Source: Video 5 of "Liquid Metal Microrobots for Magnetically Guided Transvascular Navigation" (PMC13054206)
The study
The authors make "LMbots", gallium-indium liquid metal microparticles (about 2 to 10 µm) loaded with iron nanoparticles, and test how they respond to external magnetic fields in microfluidic channels, ex vivo tissue and quail embryos.

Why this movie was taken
It belongs to the tests in quail (Coturnix japonica) embryos grown ex ovo, in culture plates without the shell, and used at embryonic day 11. LMbots were injected beneath the skin of the neck and an external magnetic field was applied; companion tests used a permanent magnet, but the magnet used here is not specified. No genetic modification, fluorescent marker or dye is described for this experiment; the view appears to be ordinary colour imaging of the embryo surface. Single panel, opening with a title card; the footage is labelled "Speed: 2 ×". No clock or scale bar is visible in the frames supplied, and the frame interval and scale are not stated.

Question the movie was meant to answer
How, if at all, do LMbots injected under the skin respond to an external magnetic field, and where are they over time?

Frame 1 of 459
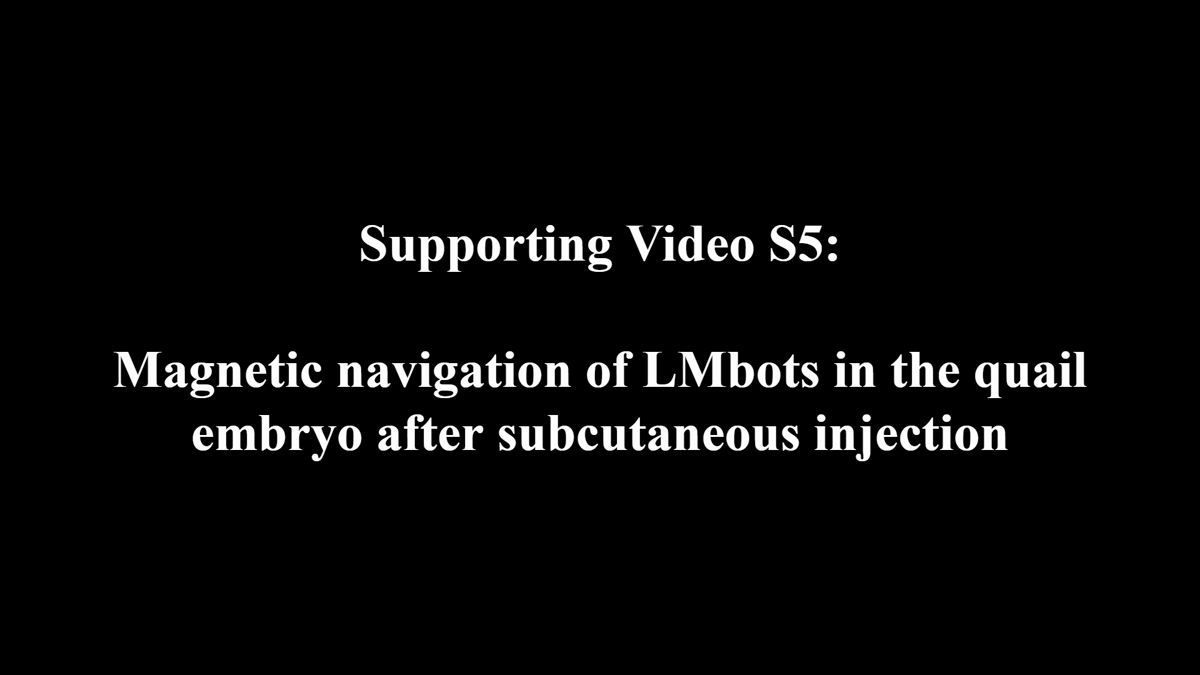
The system is a quail embryo at day 11 of an incubation that lasts about 17 days, growing without its shell, with metal microparticles placed under the skin of its neck. In quail of this age, the skin is a thin epidermis, with feather buds already elongating, over a loose dermis and subcutaneous layer. That layer is a hydrated mesh of collagen and hyaluronan holding fibroblasts and capillaries. The heart perfuses both the body and the extraembryonic vessels that exchange gas, and embryos of this age also move their necks and limbs spontaneously.

The LMbots cannot propel themselves. Iron nanoparticles inside the gallium-indium allow a field gradient to pull them, while matrix fibres, interstitial fluid and tissue planes resist. At 2 to 10 µm, single particles are close to the pore size of reconstituted collagen gels (median about 7 to 11 µm [PMC6555844]), and living dermis is probably tighter. Any travel would therefore more likely follow the fluid pocket opened by injection, or occur as a clumped mass. The test is whether magnetic force overcomes that resistance, and whether displacement can be told apart from embryo movement, tissue being dragged along, or spreading of the injected fluid.

No embryo is visible yet: this frame is only a title card. Its word "navigation" states the authors' claim, so the starting position of the particles and the embryo's condition remain unknown.

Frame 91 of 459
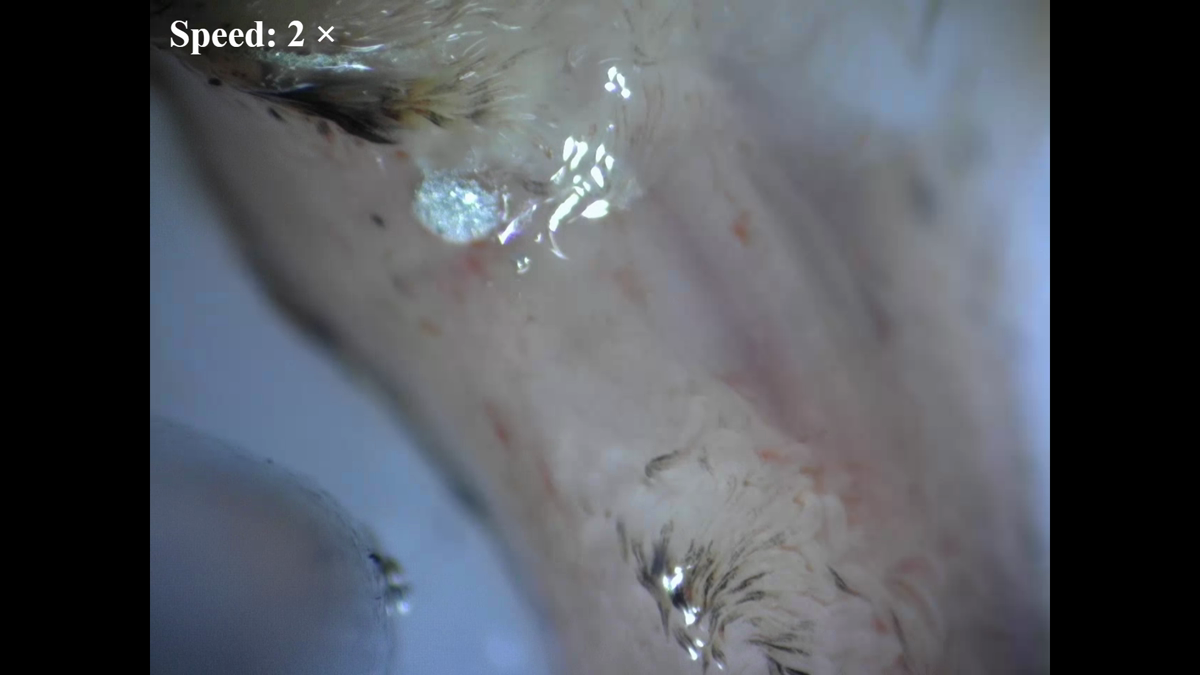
The embryo's skin is now visible, and its feather tracts are well advanced. Dark-pigmented feather filaments project from two patches separated by nearly bare, translucent skin, which fits the earlier expectation of elongating buds. The pigment is probably melanin that melanocytes have passed to the filaments' keratinocytes. Pink streaks suggest blood within or just beneath the skin, but a still view cannot show whether it is flowing.

Beside the upper feather patch, a compact, granular, glittering deposit is probably the injected LMbot mass, held together rather than dispersed through the dermis. Wet skin glints right next to it, so trapped bubbles or material leaked onto the surface remain possible, and the depth is uncertain. Redness at its edge could be a small bleed from needle-damaged capillaries or simply a local vessel.

A smooth, rounded body lies off the neck margin, with a dark fragment and two bright droplets at its tip; it could be a handled tool or part of the embryo. Because the previous frame was the title card, this gives a first reference position, not evidence of movement. Later displacement should be judged against the neighbouring feathers and pigmented spots, which would move too if the neck shifted.

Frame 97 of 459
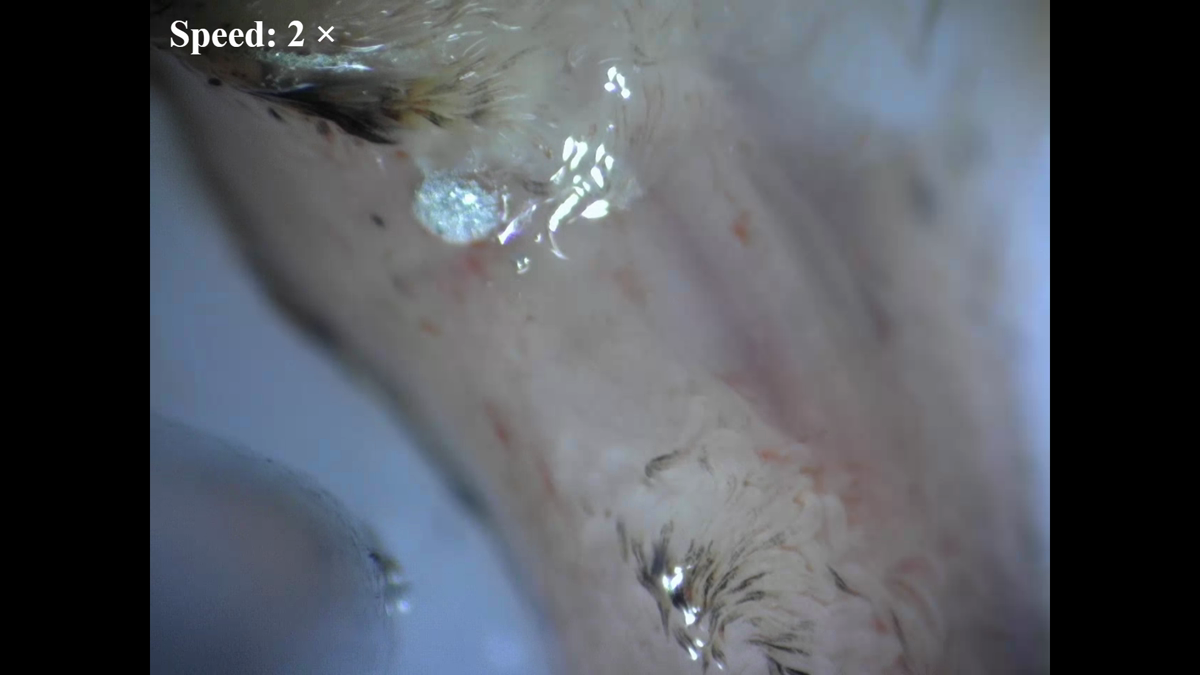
The embryo and the probable LMbot deposit both hold still over this short interval. The deposit keeps its outline and its spacing from the upper feather patch, the nearby pigmented spot and the reddened skin at its edge, and no particles visibly leave it. The neck itself makes no detectable spontaneous movement. Embryonic movement usually comes in bouts separated by pauses, so a brief quiet spell says little about the embryo's health, and blood flow cannot be judged at this scale.

The stillness does not show whether the tissue is resisting a magnetic pull, because nothing indicates whether the field is on. The deposit may simply be resting in its injection pocket, or the surrounding matrix and adhesion between the particles may be balancing a weak force. What it does provide is a steady baseline: a later shift of the deposit against these skin landmarks would be hard to attribute to neck movement alone.

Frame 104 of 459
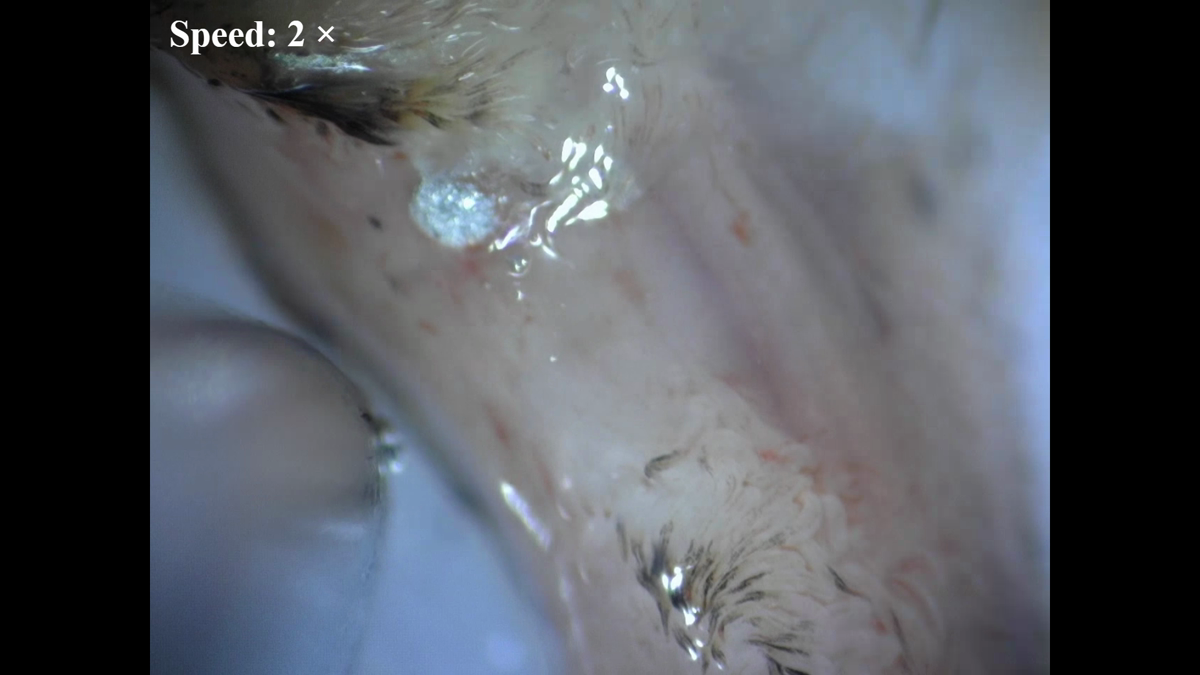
The LMbot deposit now yields toward a rounded body that advances on the neck, and it takes the nearby skin with it. The body comes in two steps with a near pause between them, and most of the skin's response follows the second. The deposit shifts by about 5% of its own width, the pigmented spot beside it by somewhat less, and a small reddish mark lying between deposit and body by only about 1%. The upper feathers move little and the lower feathers not at all.

This pattern is largest at the deposit, fades in every direction and points toward the body, while a narrow strip of background still separates the body from the neck. A push would drive the skin away, and a neck twitch would not centre on the deposit. A magnetic pull on the LMbots, passed to the dermis through collagen, therefore fits best, although traction through contact or a membrane out of view is not excluded.

The body is smooth, with no scales, claws or feather germs, which limbs carry by this age in a closely related quail [PMC6587530]. It is probably a tool, perhaps the magnet. Skin along the margin catches new light and shows brownish tints, partly because the body now shades or reflects light there.

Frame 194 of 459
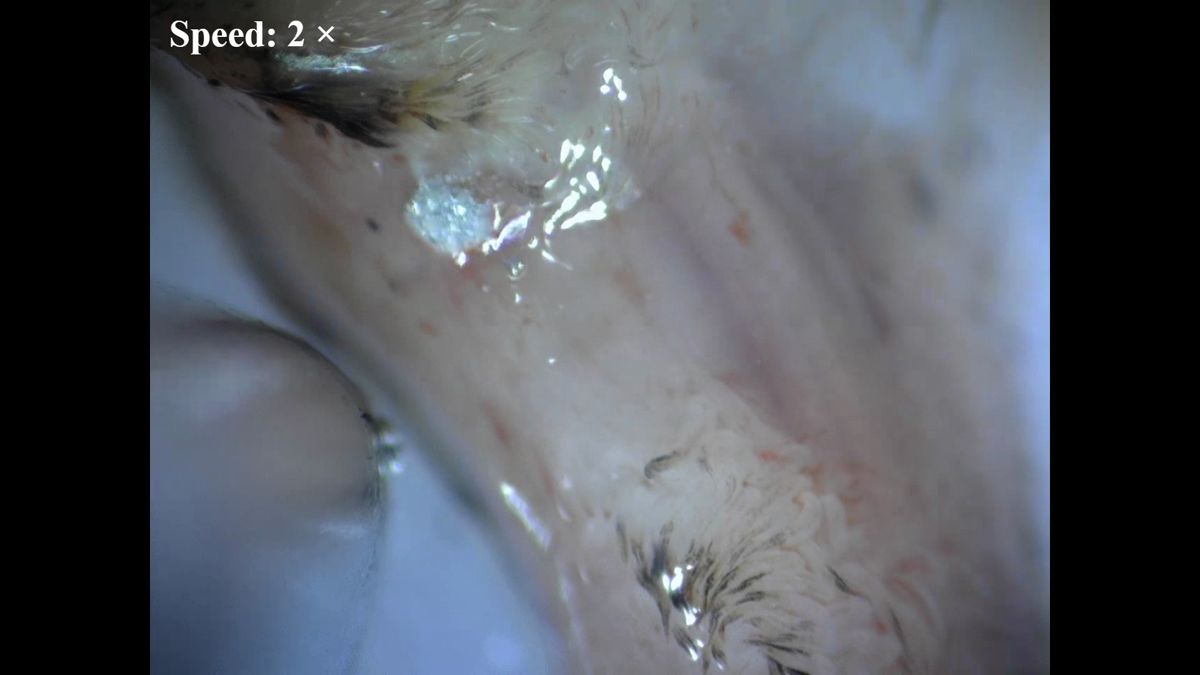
The LMbot deposit keeps moving toward the stationary body, then slows almost to a stop. It shifts by roughly a tenth of its width, mostly in the first half of the interval. The pigmented spot beside it moves about half as far, the upper feathers less, and the lower feathers not at all. The reddened skin at the deposit's leading rim travels most of the way with it, but the small reddish mark farther ahead hardly moves. The deposit therefore gains ground on that mark while remaining one mass.

This decelerating approach is what a soft, hydrated dermis would probably do under a sustained pull on the particles: skin ahead is compressed and skin behind is stretched until collagen tension balances the force. The brownish patch between the deposit and the upper feathers widens, as stretching behind it would predict. New wet glints at the lower rim probably come from the tilting surface.

A narrow gap still separates body and neck in projection. The movement centres on the deposit rather than on the skin nearest the body, so a magnetic pull is the better reading, with hidden traction still possible. The deposit mainly deforms and drags the surrounding skin; travel through the matrix is not established.

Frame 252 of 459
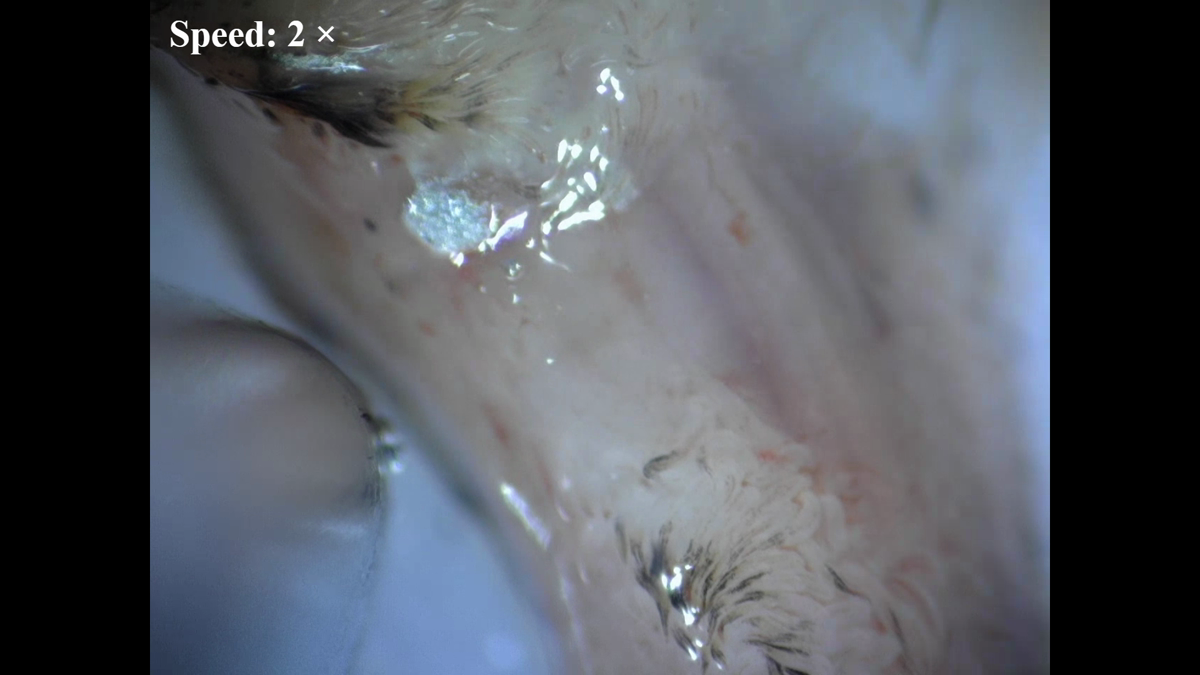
The upper neck skin drifts slowly as a block toward the neck margin, and the LMbot deposit rides with it. The deposit moves by about 4% of its width, and the pigmented spot and the upper feathers by about 3%. The distant reddish spot and the lower feathers shift by only about 1 to 2%. The spacing between deposit and spot hardly changes, and no particles separate from the mass.

This differs from the preceding approach, in which the deposit clearly led. A movement shared by all the upper skin is what slow relaxation of viscoelastic dermis, or a slight roll of the neck, would probably produce. A pull that has already taken up the local slack could also transmit its remaining strain this broadly.

The rounded body stays still and the neck shows no motor bout. That suits a held object better than a limb.

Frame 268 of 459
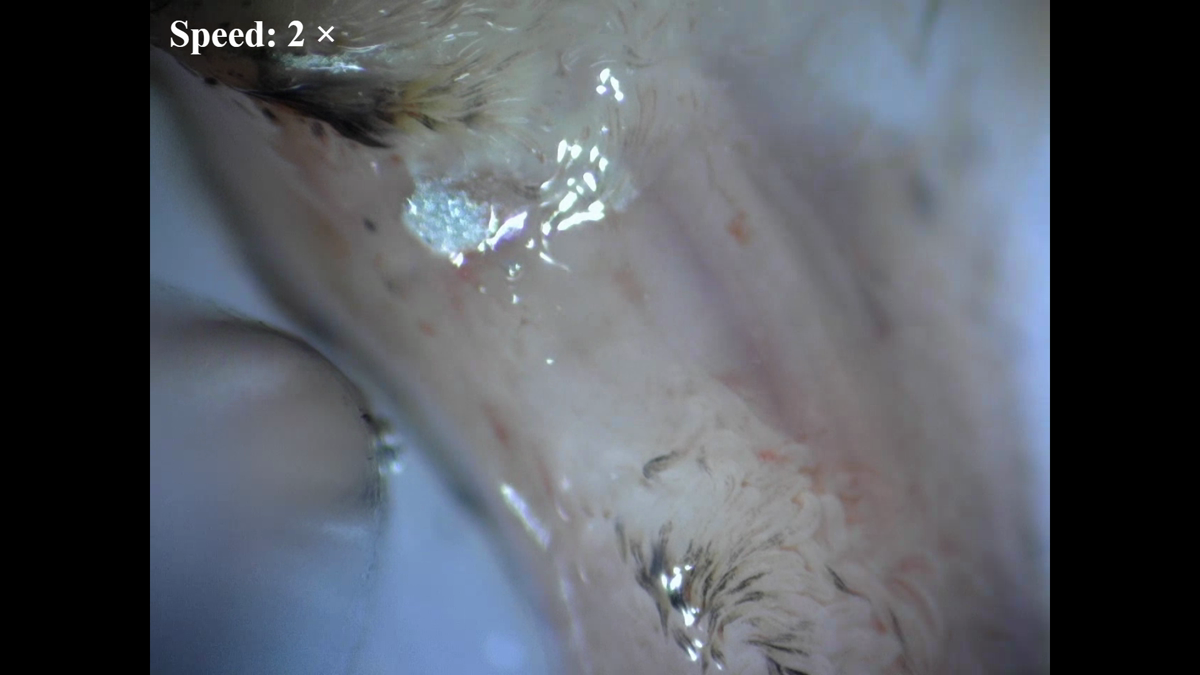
The skin and the LMbot deposit did not visibly change over this short interval. The deposit keeps its outline and its spacing from the pigmented spot, the reddened skin at its rim and the upper feathers, and no particles leave the mass. The slight creep suggested earlier has stopped or become too slow to detect. That is what a collagen network would probably show once it has taken up a small, steady load, but tissue under no load at all would look the same, so the stillness cannot reveal whether a field is acting.

The neck makes no motor bout, and the rounded body beside it holds its position and its gap from the skin margin. It shows no tremor, which makes an unsupported hand-held object somewhat less likely, while a resting limb or a fixed or braced object both remain possible. Travel of LMbots through the dermis is still not shown.

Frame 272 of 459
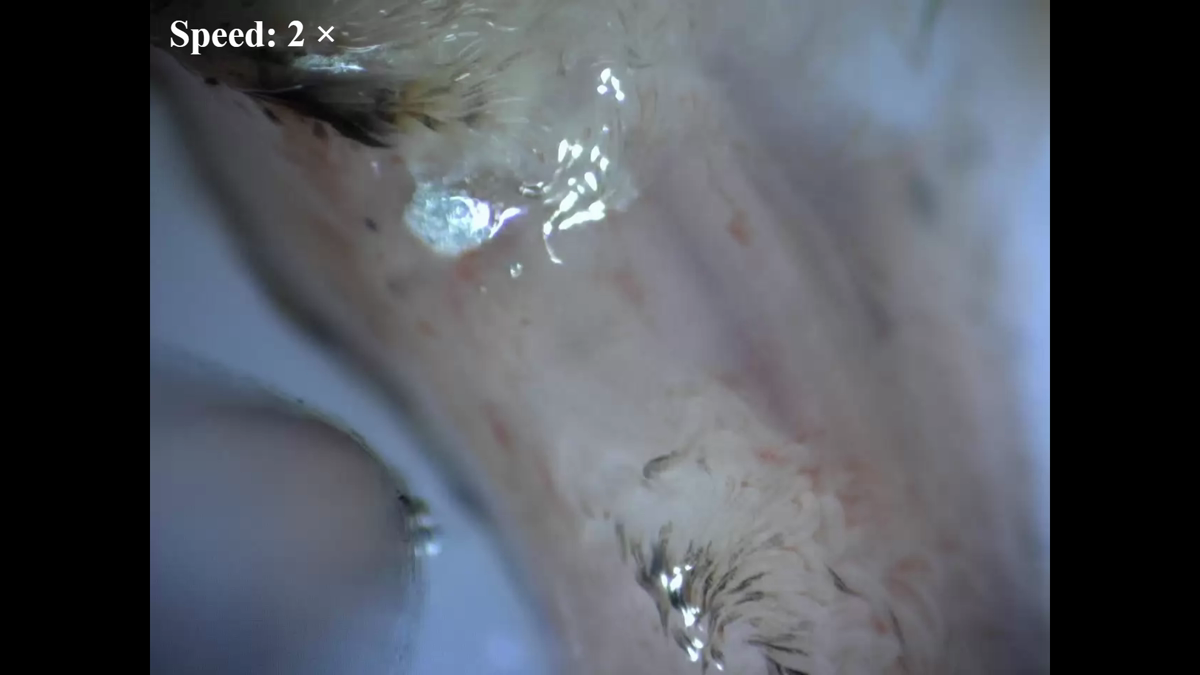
The rounded body makes one quick slide along the neck margin toward the lower feather patch, by about one deposit width, then stops, and the gap between it and the neck widens. The upper neck skin answers with a very small recoil away from the body. The LMbot deposit, the pigmented spot and the upper feathers all shift together by about 1% of the deposit's width, while the lower feathers hardly move. No particles trail after the body.

If the body is a magnet, its pull has weakened, and stretched collagen is probably beginning to draw the skin back. The recoil is far smaller than the earlier displacement toward the body, so most of that shift remains: the dermis may have relaxed around the deposit's new position, or much of the pull may persist. The neck does not jerk along with the body, as fits a moved tool.

Wet highlights vanish from the neck margin, the deposit's lower rim and the body itself, while the bright patch on the deposit changes shape. Altered lighting and the body's reflections explain this better than deformation.

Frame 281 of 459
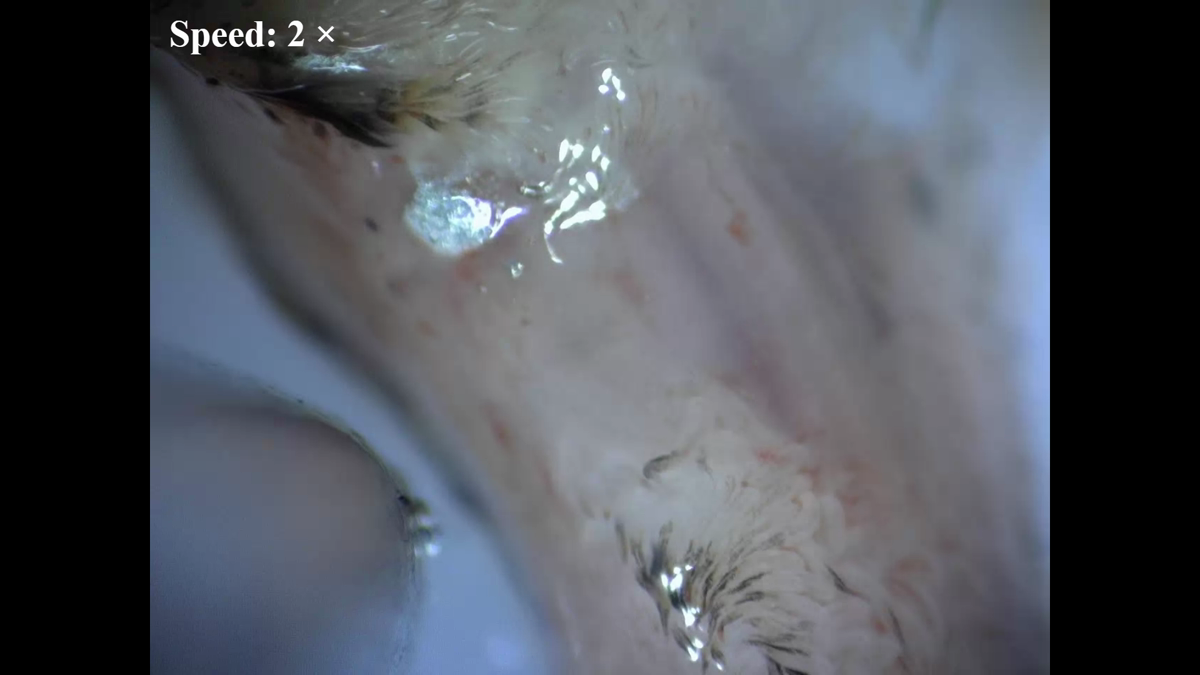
The upper neck skin continues to recoil very slowly after the rounded body's slide, and the LMbot deposit goes with it. Deposit, pigmented spot and upper feathers creep another 1% or so of the deposit's width away from the body, while the lower feathers and the distant reddish spot stay still. The deposit keeps its place relative to the pigmented spot, and no particles separate from it.

Hydrated dermis is viscoelastic: interstitial fluid has to redistribute and collagen fibres realign, so recovery lags behind the change in load. This delayed creep is what a partly unloaded skin would probably show, and it suggests that the earlier displacement had stored some elastic strain. Most of the displacement nonetheless persists. The body rests where it stopped and the neck shows no motor bout.

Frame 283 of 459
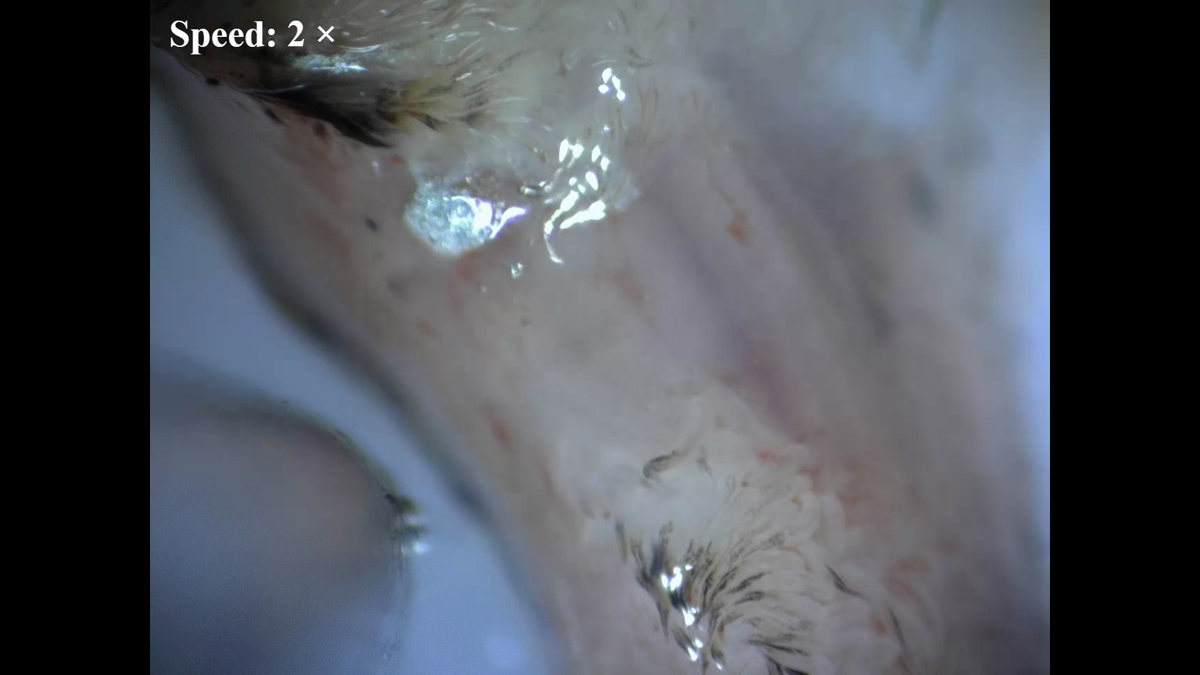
The LMbot deposit and the skin around it stay almost in place while the rounded body draws back slightly from the neck margin. The body moves as one rigid piece: the speck on its upper edge and the clump at its tip shift together by about the same amount, almost straight away from the neck. The neck margin does not follow, so the body is probably neither stuck to the skin nor holding it indented.

If it is a magnet, its pull on the deposit should weaken slightly, yet only a trace of further recoil is seen, well under 1% of the deposit's width. The change in force was probably small, or the dermis had already recovered most of its stored strain. The dark fragment and two bright droplets at the tip keep the same arrangement as before. That suits debris and fluid carried on a rigid tool better than feather filaments on a limb; iron-bearing debris is possible.

